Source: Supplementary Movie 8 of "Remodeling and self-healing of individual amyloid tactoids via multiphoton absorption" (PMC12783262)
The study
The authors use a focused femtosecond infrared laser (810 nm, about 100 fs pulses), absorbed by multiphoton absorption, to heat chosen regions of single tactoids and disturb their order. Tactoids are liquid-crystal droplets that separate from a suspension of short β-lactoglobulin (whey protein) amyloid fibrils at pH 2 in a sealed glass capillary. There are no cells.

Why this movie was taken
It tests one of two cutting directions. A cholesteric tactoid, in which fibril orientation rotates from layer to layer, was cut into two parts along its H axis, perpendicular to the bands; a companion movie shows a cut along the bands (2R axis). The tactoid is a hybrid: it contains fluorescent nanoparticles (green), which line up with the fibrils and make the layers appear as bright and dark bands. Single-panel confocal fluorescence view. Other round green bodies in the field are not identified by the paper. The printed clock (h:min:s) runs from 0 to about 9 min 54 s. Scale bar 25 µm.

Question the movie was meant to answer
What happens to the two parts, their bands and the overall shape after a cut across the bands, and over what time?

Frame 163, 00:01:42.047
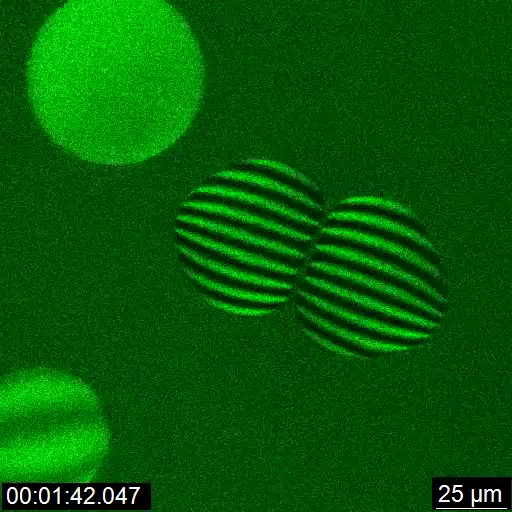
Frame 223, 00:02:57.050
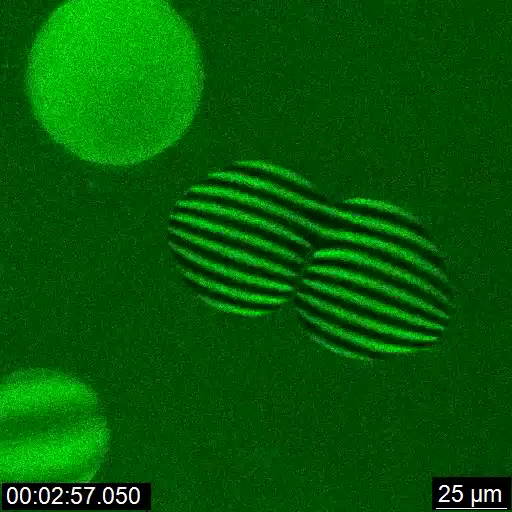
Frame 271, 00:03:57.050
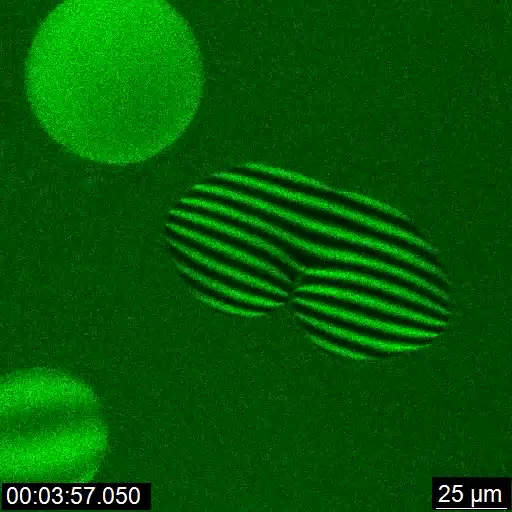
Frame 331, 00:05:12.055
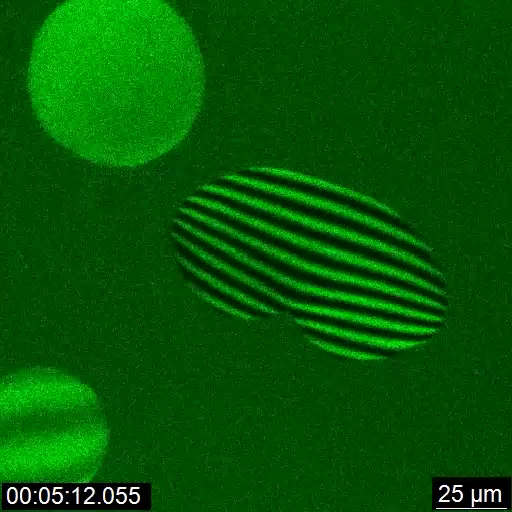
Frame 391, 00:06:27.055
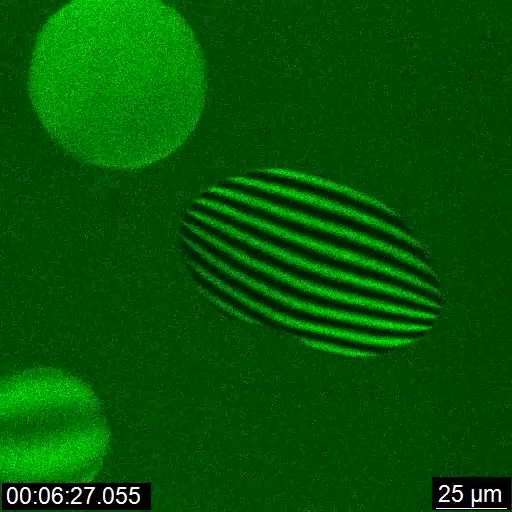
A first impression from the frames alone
The slit tip sits in a wedge darker than the suspension, suggesting an ordered, possibly non-singular (lambda-type) disclination core and not trapped fluid. Seen: from about 2:57 the receding slit ends in a widened wedge that is darker than the surrounding suspension. Each wedge narrows once the next bright band joins. Inference: trapped disordered suspension should look about as bright as the suspension outside, so the wedge is more likely ordered fibrils turned away from the laser polarization. With the bands seen edge-on, dark layers are those whose fibrils run near the optical axis, roughly parallel to the slit-tip line if the slit is a vertical wall. Established for cholesterics: lambda disclinations have a director along the line and a non-singular, relatively cheap core. The tip may therefore prefer dark layers, letting fusion move a soft defect to the surface without tearing the twist. The notes left the defect type open. Fibrils tilted out of plane or local nanoparticle loss could also darken the wedge.

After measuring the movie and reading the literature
Cut liquid-crystal droplets heal dark layers first
When striped liquid-crystal droplets cut across their stripes heal, dark stripes join across the gap before their bright neighbours (16 of 16 usable layers, six cuts in three movies), and in this movie the closing tip swells into a dark wedge that is probably ordered fibrils and not trapped fluid.

What cannot be tested here comes first: there is no polarization series or z-stack of the wedge, so the cause and the defect type remain inference.

A cholesteric droplet of amyloid fibrils was cut across its bands. The first reader saw the healing slit end in a wedge darker than the suspension and proposed an ordered, possibly lambda-type core.

The wedge is real. Its darkest patch reads 27-32 at five of five timepoints, against 74 for suspension and 36-42 for ordinary dark bands. The open slit is mostly 61-75, near suspension. The wedge's half-width is 5.4-7.6 px, against 3.0-3.6 in bands elsewhere.

Dark layers join first. Compared with the mean time of its two bright neighbours, every usable dark layer was early: 4 of 4 here, 6 of 6 in the three-piece cut and 6 of 6 in the four-piece cut, over six slits. Eleven layers already dark when the trace began were excluded. A per-timepoint test is weaker: dark beyond the last joined bright band in 85-96% on or left of the slit line, 71-87% right of it, with four central exceptions. Half-level timing cannot tell bridging from dark lobes advancing into the gap.

What is dark? As the view turns, bright bands rise from 72 to 179, dark bands remain dark, suspension is constant and a neighbour dims. This is orientation contrast, published for amyloid tactoids. Layers dark at both angles probably hold fibrils along the optical axis, so permanent darkness would not refute the idea, contrary to the first reader. That test covers ordinary bands before fusion, not the wedge.

Why dark first? Fibrils along the axis would lie in a vertical cut wall; those in bright layers meet it end-on, which is costly for amyloid fibrils. Anchoring is thus a good candidate. Its prediction of wider dark layers at the wall was only half met: they widen near the cut, but one of two natural rims widens equally. Fading of bands left of the notch suggests that tilt contributes.

The lambda label exceeds the data: while fluid fills the slit, its tip is an interface cusp. The four-piece cut keeps a fork with a dark core, 24-25 against 65-67, compatible with but not proof of such a core.

The source paper gives zipper times, a smooth closure curve, pinning elsewhere and one mismatched band. The nearest paper, PMC6718687, has the anchoring and lambda triple points in merged amyloid phases. What is left as new is the joining order and the moving dark wedge: a new case of known physics.

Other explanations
1. Trapped disordered suspension, 0.03. Against: wedge about 30, suspension 74, slit 61-75; in Movie 5 a spot that looks like trapped fluid is brighter (73-77) than the dark band it interrupts (about 28). One spot only.
2. Nanoparticle loss, bleaching or heat damage, 0.07. For: bead density is not measured. Against: slit near suspension level after the cut, darkness moves with the tip, and each site is later crossed by a bright band of normal brightness.
3. Fibrils tilted by layer bending or an oblique neck, 0.15 as the main cause, higher as a contributor. For: bands of the two halves meet at an angle, and bands left of the notch fade (98th percentile 182 to 154 between 180 and 300 s), which the best explanation does not predict.
4. A lambda disclination core already at the tip: subcase of the best explanation, not separable here, about 0.35 within it.
5. Noise, display, focus or frame-repeat artefact: excluded by size (over 10 SD), persistence and repetition.

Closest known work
PMC6718687 (opened in passages), the nearest: same amyloid cholesterics; tangential anchoring preferred, end-on contact costly; merging droplets trap defects, lambda -1/2 triple points commonest in the merged phase. Left as new: the time order, dark layers joining before bright neighbours across a cut, and the swollen dark wedge at the moving tip.
PMC11468577 (opened in passages): polarization-dependent fluorescence, stripes vanish when perpendicular to polarization; explains the contrast, no fusion dynamics read.
PMC4857480 (opened in passages): cellulose-nanocrystal tactoids fuse with bent or dislocated bands; no preferred first layer read.
PMC12783262 (source, opened): zipper timing and pinning only.
PMC9002932 (not opened, abstract): lambda +1/2 under homeotropic anchoring and field; different cause.

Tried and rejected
Trapped fluid: rejected on brightness. Gain or bleaching as cause of the rotation change: rejected, suspension constant and neighbour changed the opposite way. Extra darkness beyond ordinary dark bands: not claimed, blur. Wall-specific widening before fusion: not established, right natural rim is equal. First reader's rule 'stays dark at every polarization' as refutation: rejected, fibrils along the optical axis should stay dark. Automatic order test without censoring gave 27 of 27 but 11 layers were already dark or contaminated when the trace began, so only 16 are counted. Movie 7 as a repeat: not counted. Fixed slit traces drift off the tip at some late times.

